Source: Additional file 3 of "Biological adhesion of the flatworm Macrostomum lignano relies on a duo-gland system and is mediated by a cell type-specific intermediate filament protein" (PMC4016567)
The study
The authors describe the adhesive organs of this small marine flatworm (up to 1.5 mm long), which lie along the ventral side of the tail plate at the rear end. They then use RNA interference against an intermediate filament gene, macif1, to test whether it matters for adhesion. The tail plate is cut off and the animals regrow it with or without macif1 double-stranded RNA in the medium.

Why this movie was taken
It is the untreated control for a companion movie of RNAi animals. Whole live worms (inbred line DV1) were kept in f/2 culture medium without double-stranded RNA and filmed 9 days after tail amputation. The opening title card says this. There is no fluorescent marker; worms appear pale on a dark background. A clear tube-like tool appears in view; the paper does not name it, but it is probably a pipette used to move water. Frame interval, playback speed and scale are not given; many frames are repeats.

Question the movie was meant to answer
How do control worms with regrown tail plates behave on the substrate, including when the water is disturbed?

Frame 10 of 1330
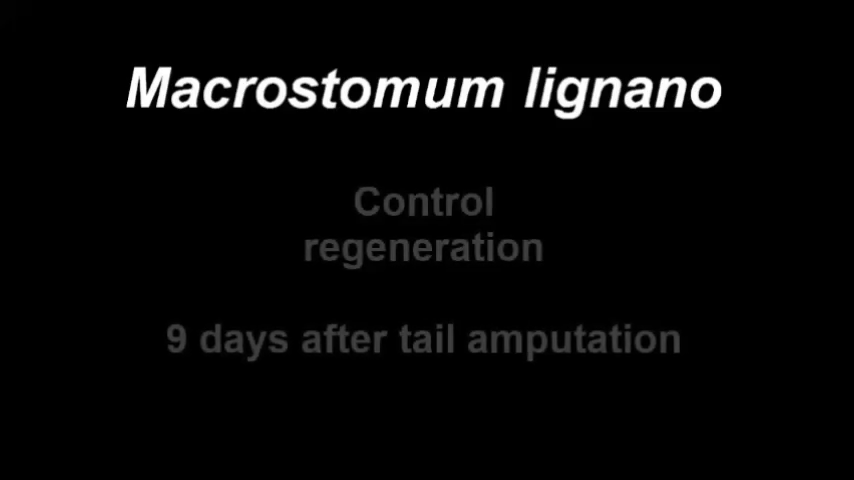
*Macrostomum lignano* holds on to its substrate with a duo-gland system, an arc of roughly 130 small adhesive organs under the rim of the tail plate. From anatomical work, each organ combines three cells. An adhesive gland cell secretes the glue, and a releasing gland cell is thought to secrete the agent that frees the tail. Both open through a modified epidermal anchor cell, whose microvilli surround the gland necks and are joined to the surface by the glue. Intermediate filaments run through the anchor cell and probably carry pulling force from the glued surface into the body, which is why the authors target macif1. Normally the worm glides on ventral cilia, and its tail can stick and let go several times within a minute (PMC6410801), useful for a sand dweller exposed to moving water.

After amputation, neoblasts, the flatworm's stem cells, supply new cells for the tail plate, so every adhesive organ must be rebuilt. Without macif1 double-stranded RNA, these controls should build theirs with normal filaments, and disturbing the water will test whether the new organs bear load.

So far only the title card is visible, fading in "Control regeneration" and "9 days after tail amputation". It sets the stage of regrowth, but no worm, tail plate or attachment can yet be judged.

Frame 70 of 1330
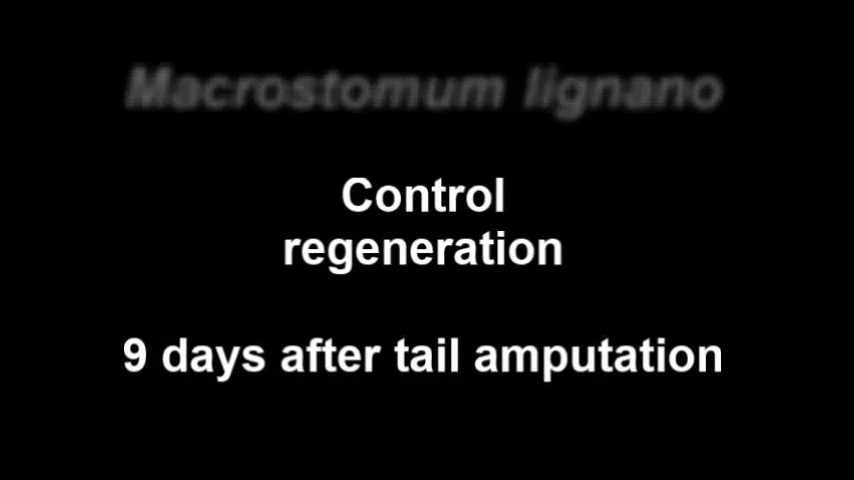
The worms are still out of view: only the title card has changed, so these frames give no evidence yet about gliding, attachment or release.

The stated stage, 9 days after amputation, does matter for reading what follows. In later counts on regenerating tails of this species, the first adhesive gland and anchor cells appear about two days after the cut, about 85 adhesive gland cells are present by day 8, and the full set of about 127 by day 10 (PMC4890501). By day 9 these controls therefore probably carry working three-celled organs, though perhaps somewhat fewer than an uncut adult. If a worm holds when the water moves, that would suggest new anchor cells have formed, linked up with both gland types and become strong enough to bear load. A worm that drifts would be harder to read, because it might have weak organs or might simply have released its tail.

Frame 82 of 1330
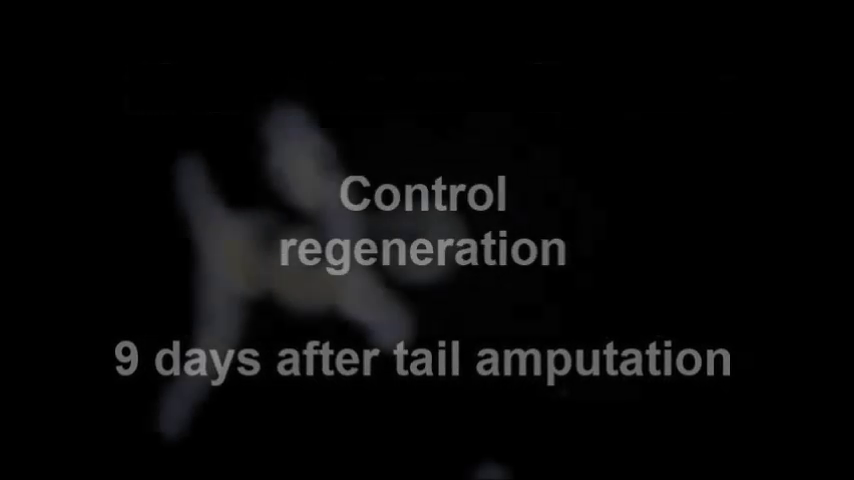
The regenerated worms come into view for the first time, several of them lying close together with their bodies crossing or touching, and another body end just entering the field. Their outlines only strengthen as the title fades; the bodies keep the same positions, but so brief a view cannot separate worms held by their tails from worms simply resting.

The bodies are elongated and differ in width and bend, as expected of soft animals without a skeleton, whose body-wall muscles work against a deformable, tissue-filled interior. The denser middle regions are probably gut, with gonads alongside. The grouping itself is not evidence of adhesion: the worms may have been pipetted together, met while gliding, or be in social or mating contact.

Heads cannot yet be told from tail plates, so neither regrowth nor attachment can be judged. A useful sign will be a rear end that stays fixed while the rest of the body swings.

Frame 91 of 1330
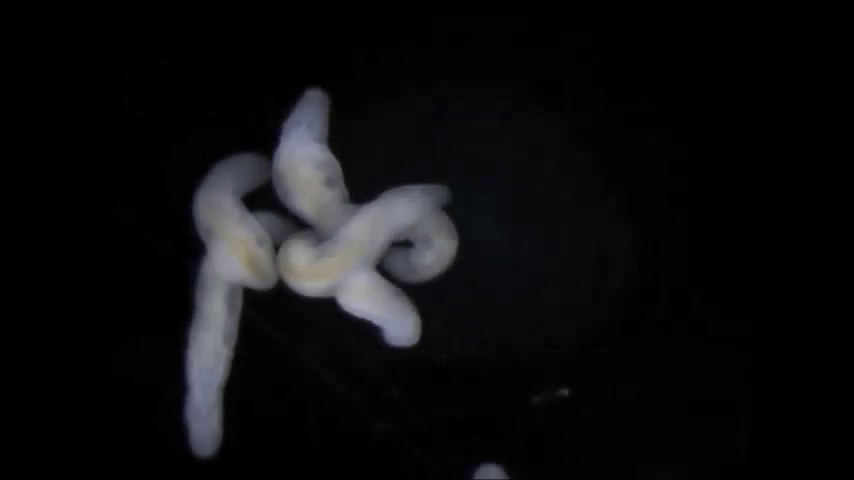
The worms are actively bending and stretching while the group stays where it was, so body-wall muscle, rather than ciliary gliding, dominates this interval. The leftmost worm curls one end inward, its neighbour draws a blunt end out into a narrower tip, and a raised end on the far side of the group swings across a coiled body. Bending probably comes from longitudinal muscle shortening on one side, and thinning from circular muscle squeezing soft tissue lengthwise.

The central bodies and one blunt end pointing away from the group barely shift while others sweep. This fits anchorage by some tails, but contact between entangled bodies could also hold them, and that blunt end may simply be inactive. Mating contact also remains possible. The denser central streaks, now clear, are probably food-filled gut, which would suggest feeding worms.

The water has not visibly been disturbed, so the new organs' strength is still untested.

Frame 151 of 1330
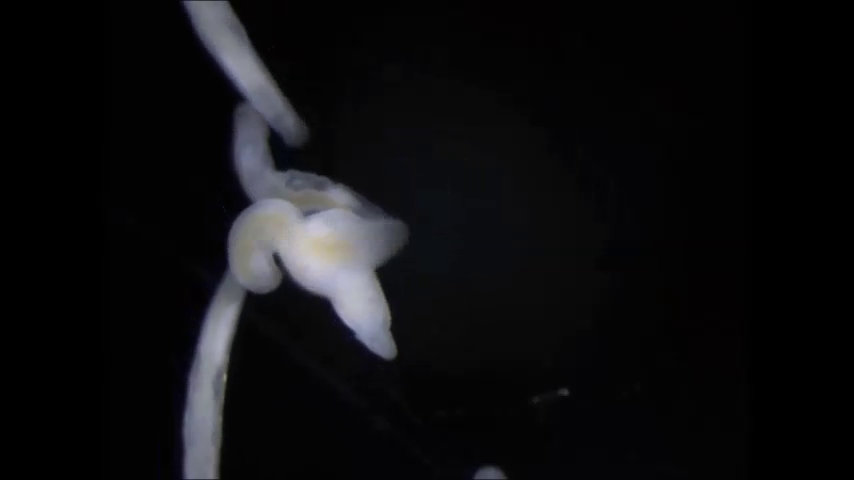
The worms now combine strong stretching with locomotion, and one leaves the group. It first lengthens and narrows away from the tangle while its hidden end stays among the others. Later that trailing end slides out and appears free, with the body extended rather than undulating. This suggests ciliary gliding aided by muscular elongation, with the head probably leading. If its tail had been glued, it has since let go, which the releasing gland could explain; but the contact was hidden, so it may only have been slipping free of its neighbours.

The worm on the opposite side also stretches out of view while its other end stays beneath a curled neighbour, consistent with tail anchorage or entanglement. The others keep coiling together. The blunt end I suggested might be inactive is clearly not: it extends, swings and then shortens into a taper.

No water disturbance is visible, so these movements show working muscle and locomotion, not yet adhesive strength.

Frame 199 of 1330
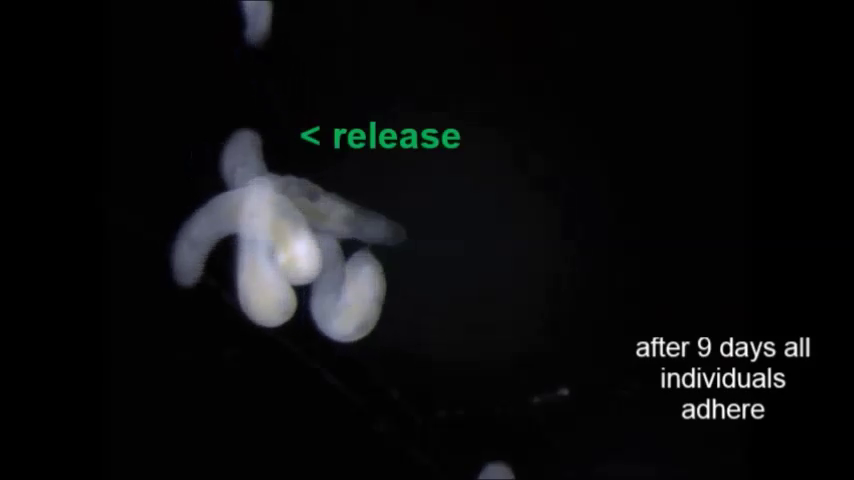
One worm completes a natural attach-and-release cycle, the first good sign that its regrown adhesive organs work. Its tail, having slid clear of its neighbours, stops and then stays in one place, where the authors add an "attach" label, while the body stretches away and pivots slightly. As the authors' "release" label appears, the tail lets go and the whole worm moves off at once. The sudden departure fits secretion from the releasing glands. Muscular peeling is less likely, because in later work worms treated with a muscle relaxant still attached and released normally (PMC6410801). That work proposes that a negatively charged molecule disrupts the glue, but such chemistry is invisible here.

The opposite worm slides steadily away, probably by ciliary gliding. In the tangle, the rearmost worm keeps one end fixed while its other end swings, consistent with tail attachment, while its neighbours uncoil and fold.

"All individuals adhere" is the authors' finding; these frames clearly support only some worms, holding against their own pull in undisturbed water.

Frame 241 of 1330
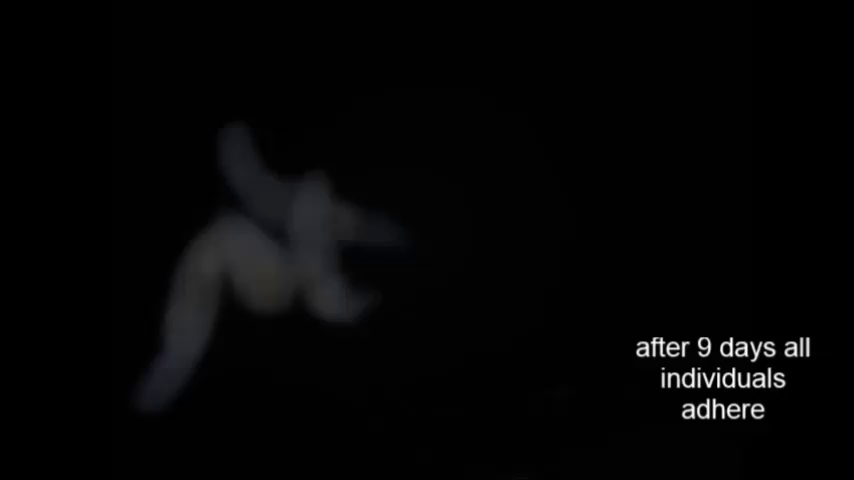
The worms still in the group keep pulling and bending without dispersing, as expected if their regrown tails act as anchors around which the body muscles work. The rearmost worm gives the clearest support: its tapered end, probably the tail plate, holds its place while the body shifts only modestly. Its neighbour uncoils and swings one end across it, and the opposite, hooked tip settles and then stays put, which would also fit attachment.

The leftmost worm reaches far outward, briefly shortens and thickens, then lengthens again, while its other end stays hidden in the tangle. The central worm folds, then sweeps a narrow tip from one side to the other over its neighbours. Both could be exploratory probing or pulling against a glued tail, but entanglement or mating contact cannot be excluded.

The released worm has left completely. The final dimming is a video fade, so this sequence ends with no visible water disturbance and holding strength still untested.

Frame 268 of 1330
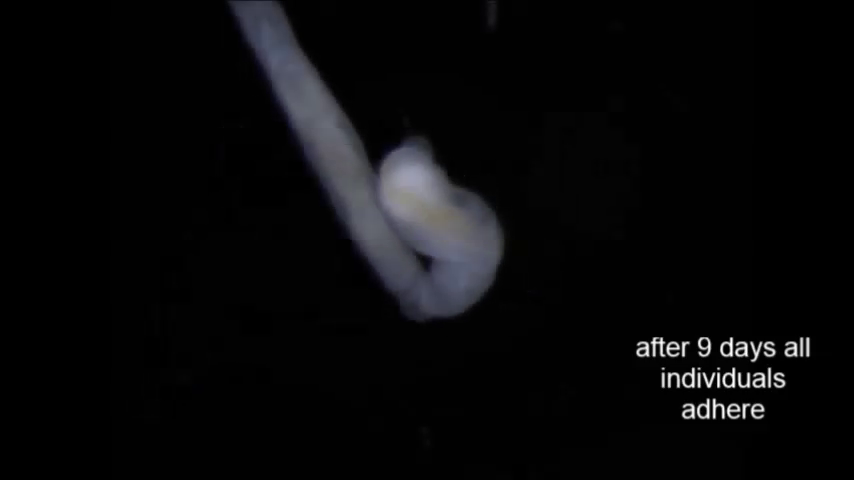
In a new shot of two worms, one swings its body around an end that holds its place, the behaviour expected when a regrown tail plate acts as an anchor. Its free end starts out pointing away from its neighbour, sweeps through a wide arc, and curls back until it meets or overlaps the neighbour's lower end. Longitudinal muscle shortening along the inside of the curve probably drives the bend. The stationary end, tipped by a small, more translucent lobe, is probably the tail plate, though it is not resolved well enough to be certain.

The neighbour stays stretched out of view while its lower end hardly moves, which also fits tail attachment, although without a visible pull it could simply be resting. The final contact may be chance, probing or mating; a reciprocal, interlocked posture is not visible.

The yellowish streak in the curled worm is probably gut containing diatoms, the usual food in culture. The water is not visibly disturbed.

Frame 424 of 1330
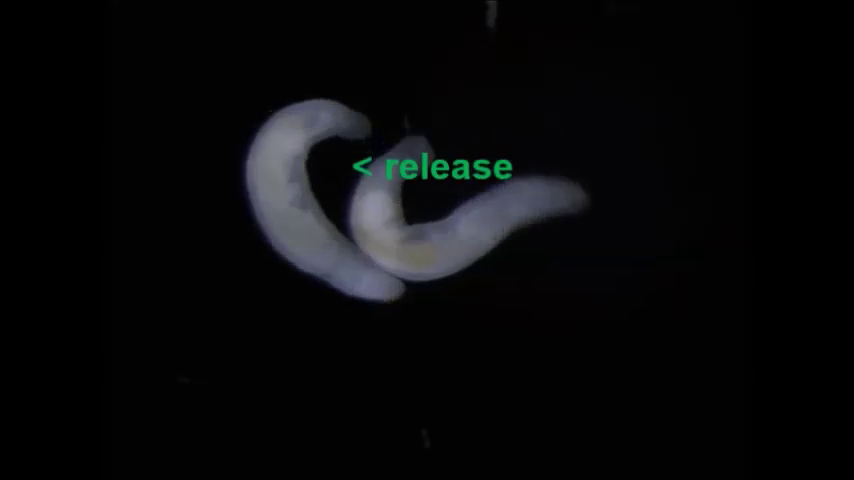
The neighbouring worm now goes through a full cycle of attaching, bearing load and releasing, while the other worm keeps hold throughout. The neighbour's rear tip moves to a new spot and stays there from the authors' "attach" label onward. The body first stretches, then shortens into a thick, lumpy form, curls, and swings almost completely round that tip. Only then does the tip shift, as "release" appears. This corrects my earlier reading: its lower end was not lastingly attached, since it moved before this attachment.

Its shortening is probably longitudinal muscle contracting along the whole body. Pull alone seems a poor trigger for release, because the tip held through strong contraction and turning; active release by the second gland is likely, perhaps helped by peeling.

The other worm sweeps from one side to the other about its fixed translucent lobe, strengthening its identification as the tail plate. With one worm letting go while the other holds, each probably controls its own release. The water remains visibly undisturbed.

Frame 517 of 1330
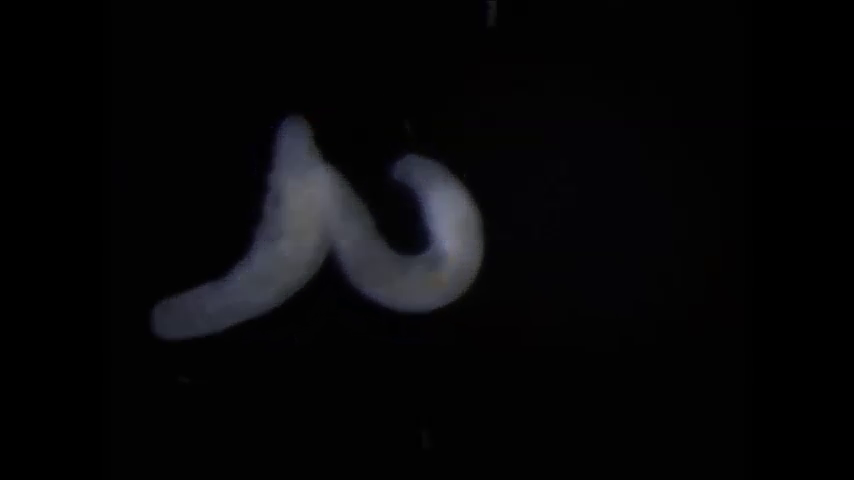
The worm that just let go soon sticks down again, so its regrown organs have now gone through repeated attachment. Its tail tip moves little more than a body width, is settled before the "attach" label appears, and then stays in place. In later work, hours of repeated detachment did not exhaust this species, and worms used different adhesive organs in turn (PMC6410801). The new hold may therefore rest on organs other than those used before, or on glue granules held in reserve.

The new hold bears load: around this tip the worm shortens into a wrinkled, thick form, then bends sharply and stretches its free end away. The wrinkles are probably body wall buckling under longitudinal contraction.

The other worm's tail shifts by nearly half a body width just after its neighbour lets go, and its broad translucent lobe narrows, perhaps as part of the rim peels off or re-seats. It then holds nearly steady while the body stretches, shortens and curls until its free end meets its neighbour. The neighbour's turn away follows that contact, so touch may have triggered it, though spontaneous probing is equally possible. The shot fades with the water still visibly undisturbed.

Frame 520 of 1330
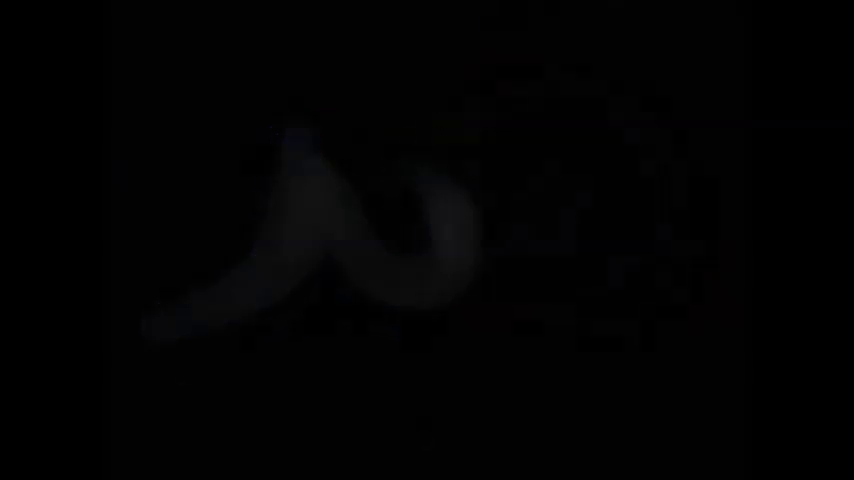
The two worms do not visibly change before the shot fades out. Both keep the same curved postures, with one worm's free end still resting against or across its neighbour, and neither tail tip shifts or lets go. The dimming is the video fade, not a change in the animals.

So brief a view adds nothing about whether the tails are glued, because a still body puts little visible pull on its adhesive organs. The case for working organs still rests on the earlier bouts, when the tips held through contraction and swinging. All of that load came from the worms' own muscles. How well the regrown anchor cells withstand an outside force remains untested in this shot, which ends without any visible disturbance of the water.

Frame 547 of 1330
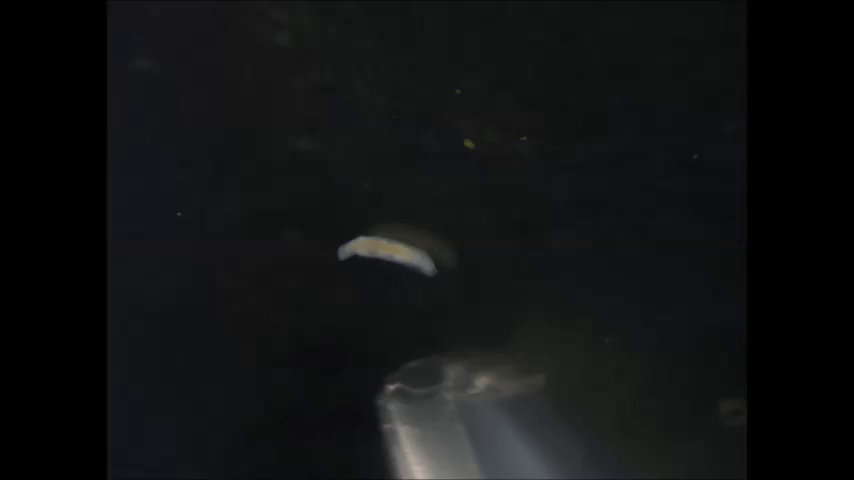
The test moves from loads the worms make themselves to a force from outside: a lone worm now lies a little over one body length from the mouth of the tube, probably a pipette. A water jet would drag along the whole body, and if the tail is glued, that pull should pass through the body wall into the regrown anchor cells, where intermediate filaments probably help carry it. The body should then swing downstream like a flag while the tail stays put; an unattached worm should be carried off whole.

The worm is gently arched and moderately extended, with a yellowish gut that again suggests diatom food. The dim copy beside it is probably a shadow or reflection, not a second worm. Neither end can be identified confidently as the tail plate, and this first view shows no response to flow. The arch could be muscular or flow-induced, so attachment and holding strength cannot be judged yet.

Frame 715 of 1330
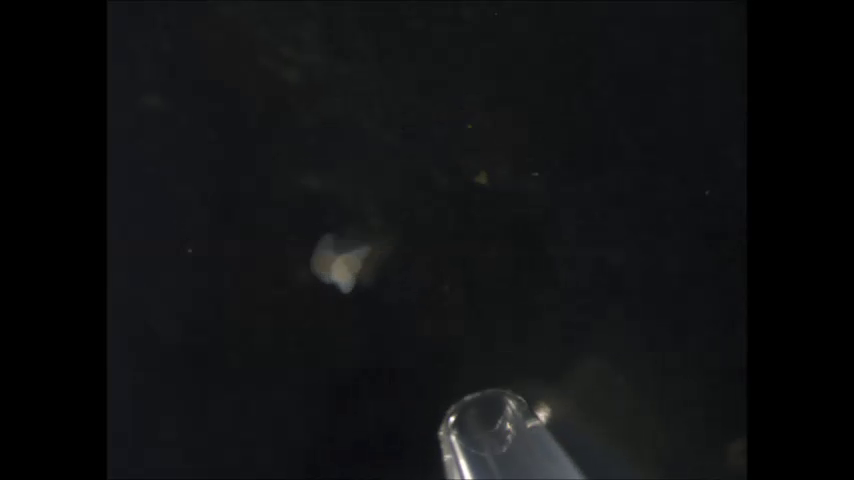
The worm's regrown tail holds against what are probably repeated pulses of water from the tube. One end, a narrow, paler lobe, keeps its place measured against debris on the substrate, so the end farther from the tube in the last view was probably the tail plate. Three times the rest of the body, after lying toward the tube or arching round, is thrown over to the far side between one view and the next. In the latest view it appears in two postures at once, a frame blend implying a fast swing.

A loose flake on the substrate beyond the mouth now gives a trace of flow. It jerks away from the mouth at the first and third of these swings, clearly more than neighbouring specks do. That favours drag on a tethered body, which the anchor cells must carry.

After the second swing the worm first lies outstretched, then draws up to about half that visible length, though tilting may exaggerate this. Contraction following the push suggests a response that reduces drag, rather than the cause of the swing. Between pulses the free end comes slowly round into a C, probably by one-sided muscle shortening. No release is visible.

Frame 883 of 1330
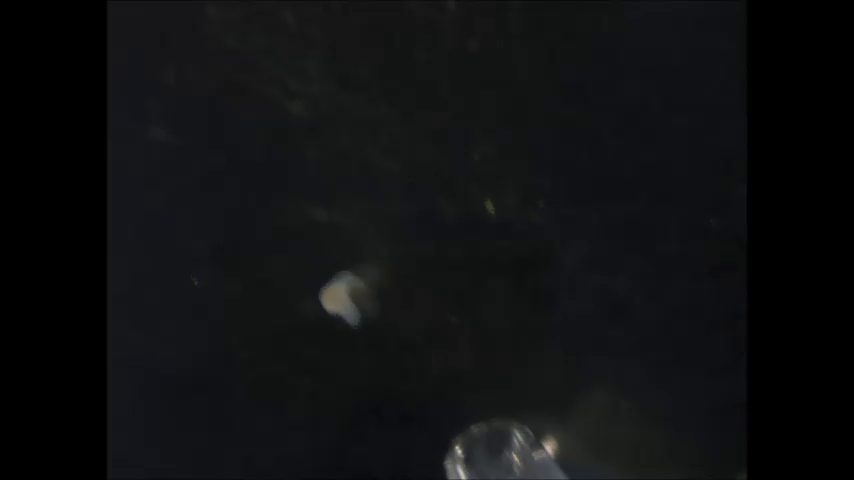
The worm keeps its regrown tail anchored through two more probable water pulses, so the hold lasts well beyond a single tug. The pale tail lobe keeps nearly the same position relative to the debris throughout. The drift of the whole scene, tube included, is movement of the dish or camera rather than slippage.

Each bout has the same order. The free end comes slowly round toward the tube into a C, then the body is thrown across to lean away from the mouth within one sampled step. Only afterwards does it shorten by roughly a fifth into a plump, nearly straight form, before slowly bending again. The loose flake beyond the mouth jerks outward as the body is thrown, more than the fixed specks around it, so spontaneous writhing is an unlikely cause. The fast swing is probably drag, and the shortening that follows a whole-body muscle contraction, perhaps a mechanosensory response that also lowers drag. The slow return is probably one-sided muscle shortening, although a backflow into the tube could help.

The lobe tilts as the body swings but does not detach, as expected if the anchor cells stay bound while the tissue above them flexes.

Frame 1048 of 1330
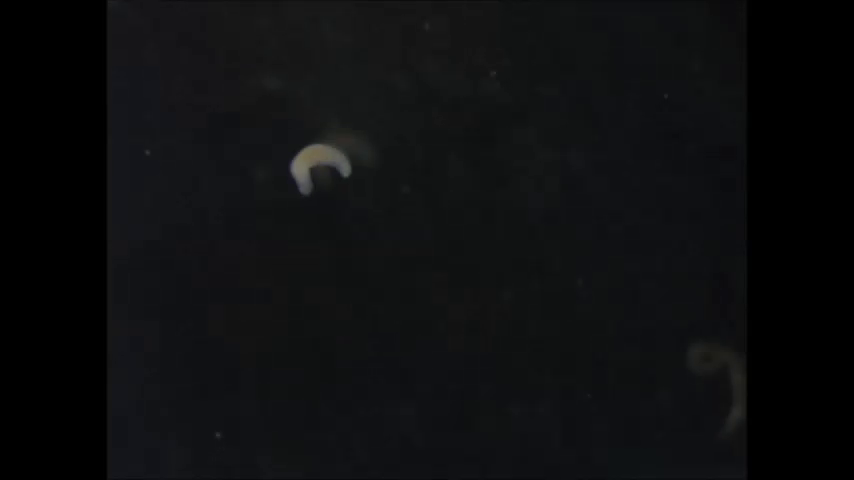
The regrown tail plate holds through two further water pulses and stays attached after the tube is withdrawn. Each time the body is flung from a C to lean away from the mouth and then shortens into its plump form. At the second swing the loose flake beyond the tube mouth vanishes from its place, while smaller specks and the pale tail lobe stay put. This is the clearest sign of flow in this shot: the same push that carried off a loose particle failed to carry off the worm. The flake's path is not resolved, so neither speed nor force can be judged.

With the tube gone, the worm relaxes into a C, lengthens, then arches its free end over. These postures therefore do not need flow; they probably reflect one-sided muscle shortening and renewed exploration. The late jump of worm and surrounding specks together is scene movement, not release. The tail lobe keeps its distance from the specks, as expected if its anchor cells remain bound to the glue. The coiled thread now in view could be debris or another worm.

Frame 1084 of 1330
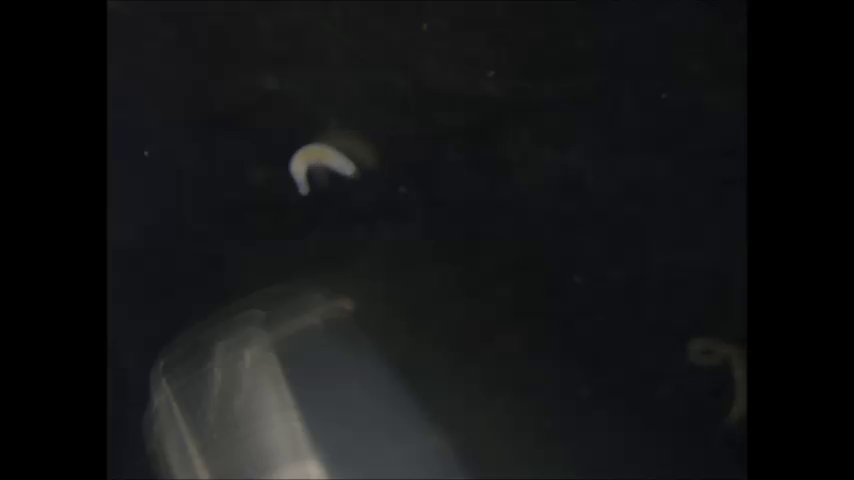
The worm keeps its regrown tail fixed and moves only its free part while the tube is brought back, so the anchor is under little added load. The free end lifts and straightens a little, then dips and reaches outward again as the body becomes slightly longer and thinner near the tail. These slow, small changes fit one-sided muscle shortening and relaxation, probably quiet exploration. The pale tail lobe keeps its distance from the nearby specks, so the small shift of the whole scene is not slippage.

The tube shows briefly at the edge of view, leaves, then comes in from the tail side, yet the worm does not draw up into its plump form. That weakly supports the idea that the earlier contractions answered water flow rather than the tube's mere presence. No speck is seen to be carried off, so no new pulse is evident yet.

The coiled thread keeps its shape throughout, which makes debris likelier than an active worm.

